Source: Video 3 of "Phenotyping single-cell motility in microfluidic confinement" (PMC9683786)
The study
The authors trap single motile algae in water-in-oil droplets held in shallow circular microwells, track the same cell at high speed for up to an hour, and test how confinement, light and chemicals affect its swimming. Two species are compared; this movie shows Chlamydomonas reinhardtii (wild-type strain CC125), a freshwater green alga with two cilia at its front.

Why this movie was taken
It belongs to the experiments using broad-spectrum white light instead of the red light used for baseline recordings. It is label-free brightfield, with no fluorescent marker. Three panels side by side show the same individual cell in the same 120 µm-diameter well, about 30 µm deep, at 0, 20 and 40 min (labels at top left). The dark ring is the trap boundary; the small object inside is the cell. The clock at lower left of the first panel runs from 0.000 to 29.950 s, apparently for all three clips. The original recording was at 500 frames per second. Scale bar 20 µm.

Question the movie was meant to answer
How does a single confined cell move under white light, where in the well does it go, and does its movement differ between timepoints?

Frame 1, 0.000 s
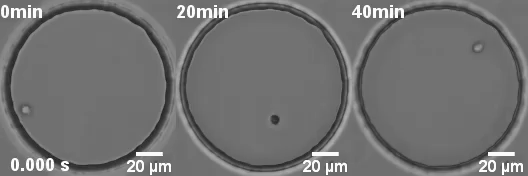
The system is one *Chlamydomonas reinhardtii* cell sealed in a droplet about 120 µm wide and 30 µm deep, so it can swim freely but soon meets a wall. In other work, its two front cilia beat in a breaststroke at roughly 50 Hz, pulling the cell at about 100 µm/s while it rolls about its axis. At that speed it could cross this well in about a second. The rolling sweeps the eyespot around, and channelrhodopsins there turn changes in light into membrane currents and calcium signals that rebalance or reverse the ciliary strokes. White light contains the blue-green wavelengths that excite these receptors and also drives photosynthesis, whereas red light mostly spares the receptors. The experiment therefore asks whether illumination changes how this cell swims and how much it follows the boundary over 40 minutes.

At the start of the clips, the cell lies almost against the wall at 0 min, about 25 µm from the centre at 20 min, and between centre and wall, closer to the wall, at 40 min. It looks dark at 20 min and pale in the other two, probably because it sits at a different height relative to focus. Its cilia are not resolved, and one instant cannot show whether it is swimming or prefers any region.

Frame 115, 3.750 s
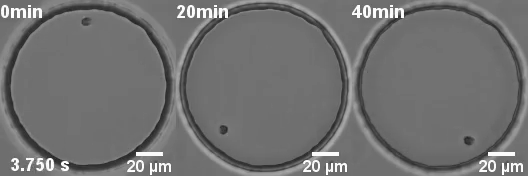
The cell swims vigorously at all three timepoints, so 40 minutes in the droplet under white light has not stopped its cilia or exhausted their ATP supply. Along its path it averages about 155 µm/s at 0 min, 135 µm/s at 40 min and 105 µm/s at 20 min.

At 0 min the cell first cuts through the interior, to about 24 µm from the centre, reaches the edge and almost stops for about 0.1 s. There its image rounds up and turns from dark to pale as it pivots, and it sets off clockwise. It checks again at the opposite side at about 2.4 s and continues clockwise. At 40 min the cell starts with a slow phase against the wall (about 15–60 µm/s for 0.4 s), leaves at up to about 210 µm/s, crosses the well and then circles anticlockwise for much of the time. At 20 min it wanders from near the centre to the wall, with repeated steps below 30 µm/s.

In other work, *Chlamydomonas* that meets a wall steeply decelerates sharply, then speeds up and leaves at a shallow angle (reviewed in PMC9586295). That fits the checks at the edge. The cell switches between dark and pale in every clip, supporting movement through the well's depth rather than a lasting difference between timepoints.

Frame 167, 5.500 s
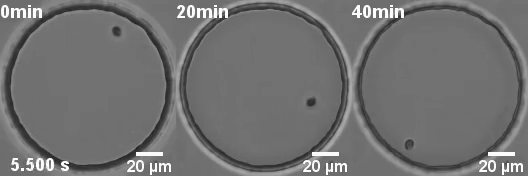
At 0 min the cell is following the wall. In 1.75 s it completes just over one clockwise lap, staying about 43–51 µm from the centre at about 185 µm/s on average. That favours guidance along the curved edge, probably by repeated ciliary contact, over chord crossings. A lap through every in-plane heading also gives no sign of steady phototaxis.

At 20 min the cell loops without making headway: it travels nearly 100 µm in about 1.1 s and ends close to where it began. Only about 0.4 s of this is truly slow, at 15–80 µm/s with a round, dark outline, as though it were pointing up or down the well. It then dips into the interior, turns pale as it reaches the wall, and leaves at up to about 200 µm/s. Its motor was therefore capable of faster travel, and most of the lingering is turning, not stalled cilia, though the cilia are unseen.

At 40 min it travels anticlockwise around the edge, then turns inward and passes about 13 µm from the centre before reaching the opposite side at about 125 µm/s overall. Neither the edge nor one circling direction binds this cell permanently.

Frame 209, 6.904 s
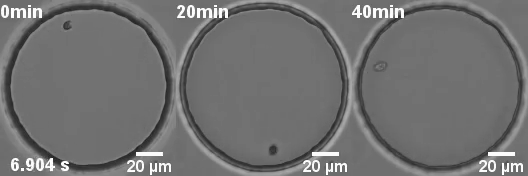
At 0 min the cell keeps skimming the wall, making most of another clockwise lap at about 185 µm/s. Its centre stays 44–52 µm from the middle of the well, so the gap between cell surface and wall is no more than about 10 µm, within reach of cilia typically 10–12 µm long. Repeated ciliary contact therefore remains a plausible guide. It fades and darkens again within the lap, so it probably changes depth without losing the edge.

At 40 min the cell runs anticlockwise along the edge, slows to about 65–90 µm/s where it presses against the wall, and is turned inward. It then bends a second time, well clear of the side wall, and passes about 8 µm from the centre, so there it is probably steering with unequal ciliary strokes. Its speed averages about 125 µm/s, lower than at 0 min.

At 20 min the cell dips inward to about 23 µm from the centre, runs out to the wall and turns back, with steps above 200 µm/s between ones near 20 µm/s. Its propulsion is therefore not persistently weak. It stays dark almost throughout, which favours tight turns at one level over large depth excursions.

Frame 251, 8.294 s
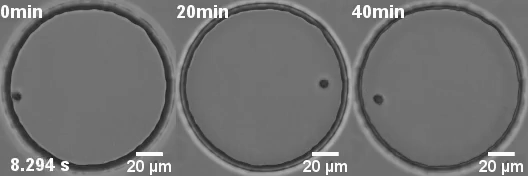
At 40 min the cell stops making long runs and turns repeatedly beside one stretch of wall, as it did earlier at 20 min. It reaches the edge twice and returns inward each time, ending only about 25 µm from where it began after some 100 µm of travel. Lingering is therefore not peculiar to 20 min. It is slowest, about 20–50 µm/s for 0.4 s, while it presses against the wall, where its outline becomes round as it pivots. It turns pale and bright-centred later, away from the wall and partly while moving at 110–130 µm/s, so that change probably reports height. Contact-triggered turning explains the first check; unequal ciliary strokes could explain the loop.

At 20 min the cell reverses direction along the wall, slowing to 20–35 µm/s as it does so, then leaves the edge at about 155 µm/s before its advance drops again near the opposite wall. It stays mostly dark, which still favours turning at one level.

At 0 min the cell continues clockwise for about four-fifths of a lap at about 170 µm/s. It drifts to about 43 µm from the centre, then swings back almost to the wall, so its guidance is looser than a fixed gap would suggest.

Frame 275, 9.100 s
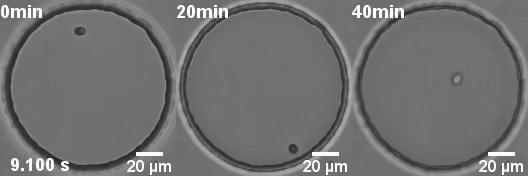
At 0 min the cell stops its fast clockwise run and swims backward. It arrives at about 165–190 µm/s, halts within about 0.1 s, then backs up about 10 µm at 35–50 µm/s, some 41 µm from the centre and clear of the side wall. Its body keeps pointing along the original course: the paler end, which leads during its ordinary runs and is probably the ciliated front, now trails. That argues against a tight turn and for a switch from breaststroke to the symmetric, undulating beat. In other work calcium drives this switch, and CC-125 cells make it spontaneously about 0.085 times per second, with no external stimulus needed (PMC11621555). No event in the clip accounts for its timing, and the cilia themselves are unseen.

At 20 min the cell alternates runs of about 140–200 µm/s with steps of 45–75 µm/s and ends near the wall. One slowing is about 25 µm from the centre, so this intermittency occurs in the interior as well as beside the edge.

At 40 min the cell touches or nearly touches the wall, turns inward and crosses near the centre at about 95–155 µm/s. It stays bright-centred and elongated during this travel, so that appearance probably marks height relative to focus.

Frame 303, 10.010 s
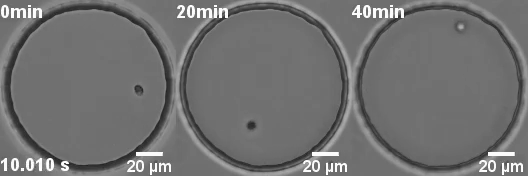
The cell ends its backward phase at 0 min and picks a new heading. It nearly stops, pivots by roughly a right angle until its paler front faces the wall, and swims forward into it. It is held there for about 0.1 s, then resumes its clockwise course at about 170 µm/s almost at once. In other work, cells also leave the symmetric-beat state on a randomised heading (PMC11621555), so the sequence fits a brief beat reversal followed by recovery. It then cuts inward, to about 35 µm from the centre.

At 40 min the cell lingers about 10–14 µm from the centre for 0.3 s, its image shrinking to a round ring and changing from pale to dark, before running outward at 100–135 µm/s. Side-wall contact cannot explain this slow phase; swimming up or down the well, perhaps to floor or ceiling, probably does. On reaching the edge region it veers clockwise, opposite to its earlier laps, so approach angle may set its circling direction better than a fixed handedness.

At 20 min the cell follows the wall for about 24 µm, turns back inward, accelerates to roughly 130–190 µm/s, then almost stops in the interior, repeating its intermittent pattern.

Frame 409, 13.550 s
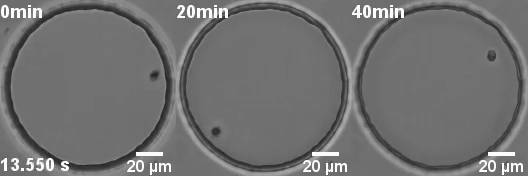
At 0 min the cell has resumed edge circulation. It makes about two clockwise laps in 3.5 s at about 170 µm/s, so the backward phase left no lasting motor deficit. It is checked briefly at the edge twice, to about 15 and 50 µm/s, and strays to about 32 µm from the centre before returning, so the wall probably recaptures it rather than holding it continuously.

At 20 min the cell tours much of the well. It visits the wall, loops through the interior with one near-stop about 17 µm from the centre, turns pale as it runs to the opposite wall, follows that wall anticlockwise, then darts inward and back. It ends with nearly a second beside the wall at mostly 5–105 µm/s, its outline round, so it is probably reorienting with its front turned up or down. Runs between these pauses reach about 200 µm/s.

At 40 min the cell crosses the interior to the opposite wall, follows it clockwise for a short way, then crosses back and turns anticlockwise along the far edge, averaging about 100 µm/s. Contact therefore does not commit it to circling or to one direction; incidence angle or ciliary steering probably decides. The contrast with 0 min lies in both path persistence and speed, and three short clips cannot attribute it to light.

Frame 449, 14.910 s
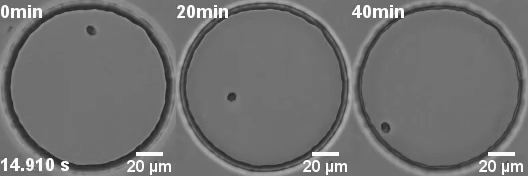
The cell at 40 min follows the edge again, so the wall can still guide it. It sweeps anticlockwise through about half a lap, 33–50 µm from the centre, and reaches the opposite wall. Its dark–pale–dark changes suggest that it changes depth along the way. It advances at about 70–130 µm/s, while the 0 min cell covers nearly four-fifths of a clockwise lap at about 175 µm/s, cutting in to 33 µm and returning to the edge. Net speed therefore differs even when both are circling. Vertical motion, a wider helical path or weaker ciliary beating could explain this, but light cannot be singled out.

At 20 min the cell curves inward from the edge, peaking near 190 µm/s, then slows to about 30 µm/s some 17–19 µm from the centre. It turns out to the wall, is checked there at about 40 µm/s, and is sent back inward at 125–210 µm/s. The interior turn, made without side-wall contact, again points to ciliary steering or floor or ceiling contact.

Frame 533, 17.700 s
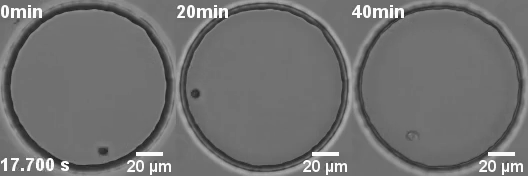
At 40 min the cell now circles steadily, completing just over one anticlockwise lap in 2.8 s while staying about 42–54 µm from the centre. Its guidance by the wall can therefore persist as it does at 0 min, which weakens path persistence as a fixed difference. It still advances more slowly, about 118 µm/s on average against 160 µm/s at 0 min. After its first dark positions, where it slows to about 40 µm/s against the wall, it stays mostly pale, so it probably keeps to another height; one depth change would add little path, making a wider helix or weaker ciliary stroke likelier.

At 0 min the cell makes nearly one and a half clockwise laps. It mostly keeps 45–54 µm from the centre at 150–200 µm/s, cuts in once to 32 µm without slowing, and drops to 70–90 µm/s near the end while pressed against the wall.

At 20 min the cell spends about 0.8 s hopping along one stretch of wall, drifts inward and doubles back, then makes a fast dash at about 200 µm/s to 22 µm from the centre and returns to the wall, where it slows to about 20–40 µm/s. It stays dark, so turning at one level, triggered by contact or steering, probably drives these returns.

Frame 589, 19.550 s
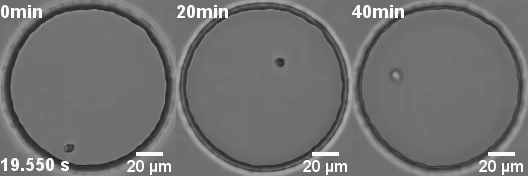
At 0 min the cell regains full speed, so its slowing at the end of the last interval was transient. It completes just over one clockwise lap at about 180 µm/s, starting with a cut inward to 37 µm from the centre and then keeping to 41–52 µm. It turns pale for much of the lap, then dark again, without slowing consistently, so changing height does little to its propulsion.

At 40 min the cell makes about four-fifths of an anticlockwise lap at about 130 µm/s, slightly faster than before, then drifts inward to about 34 µm. It stays pale throughout, yet the 0 min cell is faster even when pale. A wider helix or weaker stroke therefore remains likelier than depth as the reason for the difference, although focus may differ between clips.

At 20 min the cell lingers at the wall for about 0.9 s, shuttling within about 25 µm in short hops of 20–140 µm/s, probably reorienting by ciliary contact. It then leaves at up to about 220 µm/s, curves past the centre into the other half of the well and turns sharply about 34 µm from the centre, dropping briefly to 20 µm/s. That last turn, clear of the side wall, again suggests ciliary steering.

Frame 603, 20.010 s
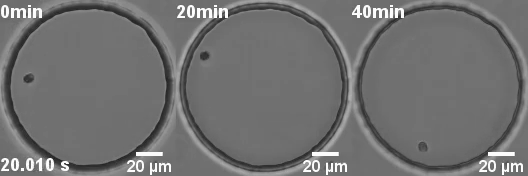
The wall deflects the 0 min cell from its edge course. It follows the wall clockwise at about 140–180 µm/s, pressing out to 54 µm from the centre, then within about 0.15 s swings roughly 70–80° inward and is 9 µm further from the edge. It barely slows, unlike during its backward episode, so ciliary contact or a brief imbalance between the two strokes probably redirected it without any stop or reversal of beating.

At 20 min the cell recovers from its interior turn and runs almost straight to the wall at 125–190 µm/s. On arrival its advance drops to about 20 µm/s, which supports contact slowing it there.

At 40 min the cell continues its inward drift as a nearly straight chord, passing about 30 µm from the centre and reaching 46 µm again. It averages about 125 µm/s, similar to the 20 min run. It changes from bright-centred to darker without a lasting stop, so it probably changes height while crossing. Leaving the wall therefore need not involve lost propulsion.

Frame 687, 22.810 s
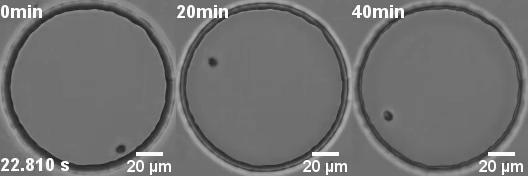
At 20 min the cell works its way anticlockwise around the well in 2.8 s, averaging about 130 µm/s, so its earlier lingering was a phase rather than a lasting inability to travel around the edge. It does not hug the wall, though: it zigzags between the edge and the interior, coming within 20–35 µm of the centre three times, and is checked to 30–50 µm/s at several wall contacts. Only the last third, along one arc, is continuous wall-following.

At 0 min the cell makes about 1⅔ clockwise laps at about 180 µm/s. Its inward swing in the last note was therefore a brief deflection. It turns from dark to pale and back without slowing.

At 40 min the cell leaves its anticlockwise path, bends inward about 30 µm from the centre, reaches the opposite wall, and is turned back at about 55 µm/s. It crosses to within 7 µm of the centre, where it almost stalls (20–45 µm/s for about 0.2 s) while turning from dark to pale, then runs to the wall, pauses there and continues clockwise. The central stall, far from the side wall, suggests a vertical turn or floor or ceiling contact. Now that it is 40 min that wanders while 20 min goes around, switching between the two appears to be part of the cell's ordinary repertoire, not a steady trend with time in light.

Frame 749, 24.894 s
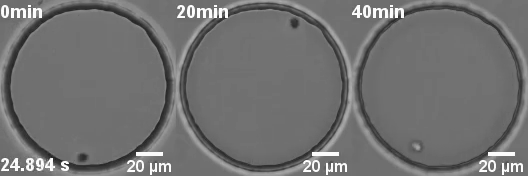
At 40 min the cell now circles steadily clockwise, opposite to its earlier laps. It completes almost nine-tenths of a lap, 42–52 µm from the centre, at about 130 µm/s apart from one brief slowing to 55 µm/s. The wall therefore guides it in either direction, so its entry angle probably matters more than any fixed ciliary handedness. It still trails the 0 min cell, though by less than before, so at least part of the deficit varies over seconds rather than being a fixed loss of ciliary power.

At 0 min the cell slows to 75–100 µm/s as it presses against the wall and comes off it, then regains 150–200 µm/s, completing just over one clockwise lap.

At 20 min the cell crosses the interior at up to 200 µm/s, reaches the opposite wall and turns anticlockwise along it at 110–170 µm/s. It then lingers beside the wall for about 0.5 s, moving less than 10 µm at 15–50 µm/s, before leaving at 160–215 µm/s. It is no closer to the wall while lingering than at its first contact, so proximity alone does not explain the pause; brief reorientation, ciliary imbalance or vertical motion could.

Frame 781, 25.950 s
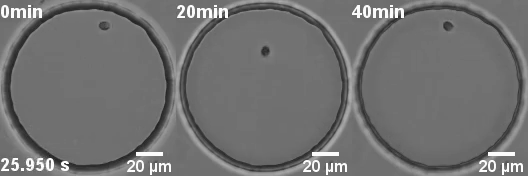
At 40 min the cell narrows its speed gap with 0 min. It continues clockwise for about half a lap, 45–51 µm from the centre, at about 137 µm/s on average, changing from bright-centred to dark with only one brief slowing. At 0 min the cell also makes just over half a clockwise lap, averaging about 158 µm/s: it is checked twice to about 55 µm/s while close against the wall, then reaches about 250 µm/s as it comes free. This further weakens the idea of a fixed loss of ciliary power at 40 min.

At 20 min the cell runs anticlockwise at up to about 215 µm/s, halts almost completely for about 0.2 s near the wall, then heads back the way it came at 115–190 µm/s and veers inward. During the halt it looks round and turns from pale to dark, then elongated again as it leaves, so it probably pivoted through the depth, perhaps on ciliary contact. A brief beat reversal is possible, but the round outline hides which end leads.

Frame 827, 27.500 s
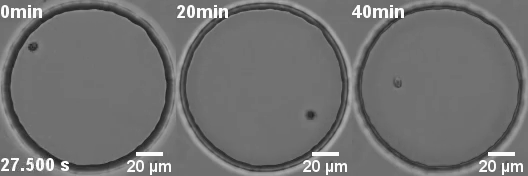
At 20 min the cell tests the wall before following it. It turns outward from the interior, reaches the wall at about 120 µm/s, returns 28 µm inward, then approaches almost the same place again. The second time it curves clockwise along the edge at about 115–120 µm/s. One stretch of wall thus both repels and guides it, so contact angle or ciliary steering, not location, probably decides. Its earlier lap ran anticlockwise, which also argues against a fixed circling direction. It stays dark, favouring in-plane turns, although a brief reversal could explain the inward leg.

At 40 min the cell covers nearly three-quarters of a clockwise lap at 105–150 µm/s, but cuts inward twice, to 33–37 µm from the centre. The wall evidently recaptures it after the first cut.

At 0 min the cell makes about four-fifths of a clockwise lap at 150–175 µm/s, then slows to about 115 µm/s near the wall. Its average still exceeds the 40 min cell's, by only about 155 to 135 µm/s.

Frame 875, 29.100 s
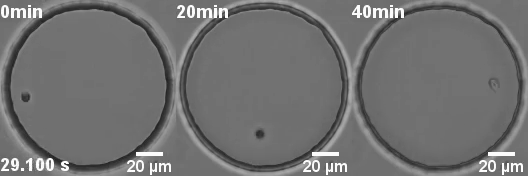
The cell at 40 min swims backward, then as fast as it does at 0 min. About 32 µm from the centre it halts and backs up about 13 µm over 0.45 s at 30–45 µm/s. Throughout, its open, paler end keeps facing the way it had been going, so the front trails. It then resumes almost its original heading at 120–130 µm/s. Side-wall contact is not the cause, and a turn would have swung the body round; a brief switch to the symmetric, calcium-dependent beat fits best, as at 0 min near 9 s, although the cilia are unseen. It next follows the wall clockwise, slowing to about 75–100 µm/s against it, and cuts inside the curve at up to about 200 µm/s, strong evidence against a fixed loss of ciliary power.

At 0 min the cell makes nearly nine-tenths of a clockwise lap at about 165 µm/s, so its last slowing was again transient.

At 20 min the cell leaves its clockwise path and crosses the interior at 100–180 µm/s, becoming bright-centred partway, which suggests a depth change. It meets the wall, follows it anticlockwise for about 30 µm, nearly stops for 0.2 s, and then turns inward at 110–155 µm/s before stalling again. This reversal of circling within about a second again favours entry angle over fixed handedness.

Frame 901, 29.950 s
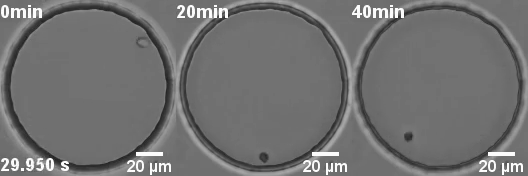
In all three clips the cell slows when it presses against the wall, then speeds up again, so close contact probably checks its travel briefly through hampered ciliary strokes, reorientation or extra drag. Deceleration followed by acceleration is also the signature of steep wall contact in other work on this species (reviewed in PMC9586295).

At 0 min it travels clockwise for about two-fifths of a lap. It nearly touches the edge, drops from about 165 to 95 µm/s as it is turned inward, then cuts inside the curve and regains about 195 µm/s. At 40 min it also continues clockwise, about a third of a lap, slowing from roughly 165 to 30 µm/s at the wall before leaving at 125–160 µm/s. Both clips change focus, suggesting depth excursions.

At 20 min the cell turns outward again and meets the wall. It then shuttles back and forth within about 20 µm at 40–140 µm/s, staying dark and round, so repeated reorientation at the wall is likely; its outline does not show which end leads, so brief beat reversals cannot be excluded.

The cell thus remains motile throughout. Circling is most persistent at 0 min, but overlapping speeds and switching behaviours give no clear light-driven trend.

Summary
A single *Chlamydomonas* cell, known from other work to be pulled by two front cilia, swims in a shallow droplet where it soon meets a wall. The curved edge repeatedly guides it, probably through ciliary contact, and close contact slows it in every clip. Turns away from the edge suggest unequal ciliary strokes or floor or ceiling contact. The cilia are never resolved.

At 0 min, after an initial dip into the interior, the cell circles clockwise, about 15 laps in 30 s at a median of about 170 µm/s, mostly 43–53 µm from the centre. It stops and swims backward once near 9 s, then resumes.

At 20 min it alternates runs of up to about 200 µm/s with near-stationary turning, using both interior and edge (median about 120 µm/s). It zigzags once around the well (20.0–22.8 s) and ends shuttling beside the wall.

At 40 min it mixes anticlockwise circling, crossings and lingering, circles steadily at 14.9–19.6 s, then goes clockwise after about 22 s. Its median is also about 120 µm/s, with bursts near 200 µm/s at 0.5–2.3 s and near 29 s. It swims backward once, at 27.6–28.0 s. Changes in focus suggest that it also explores the well's depth.

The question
The movie answers this partly. It clearly shows that the cell stays motile at all three timepoints, uses the edge heavily (more than 40 µm from the centre for about 90%, 60% and 70% of the time at 0, 20 and 40 min) and sometimes crosses the interior. Within these clips its movement differs: persistent fast clockwise circling at 0 min, intermittent wandering at 20 min (15.4, about 1 and 3.5 net laps at 0, 20 and 40 min, the first clockwise, the others anticlockwise), and mixed, generally slower swimming at 40 min. However, the 20 min cell goes around the well at 20.0–22.8 s, and the 40 min cell at times matches 0 min speeds, so the differences are not fixed states. The authors' red-light example in a well of the same diameter also keeps near the edge, though more slowly (median about 45 µm/s), but it is a separate recording. One cell and three 30 s clips cannot separate an effect of white light from time, confinement or ordinary behavioural switching.

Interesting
1. The cell circles clockwise at 0 min, but in both directions at 20 and 40 min. Entry angle probably sets direction, rather than fixed ciliary handedness; moderately sure. Relating incidence angle to exit direction over hundreds of wall encounters would test this, as would comparing mutants with altered ciliary length or dominance.

2. Two stalls away from the side wall are backward swimming: at 0 min (8.9–9.2 s) and 40 min (27.6–28.0 s) the cell backs up 10–13 µm while its leading end keeps facing forward. A spontaneous switch to the symmetric, calcium-dependent beat is the likeliest cause; fairly sure of the reversal, less of the beat. Other work finds CC-125 makes this switch about 0.085 times per second, less often in *ppr2* (PMC11621555). Many other slow phases, especially at 20 min, show a rounder outline instead and are probably pivots or vertical swimming. High-magnification imaging of the cilia, lowered external calcium, or *ppr2* could test this.

3. The cell travels more slowly at 40 than at 0 min even when circling in both clips (about 120–135 against 165 µm/s). A wider helix, a weaker stroke or a different depth could explain this; low confidence, given the overlap. Three-dimensional tracking with beat-frequency measurement, in many cells under red and white light, would test it.

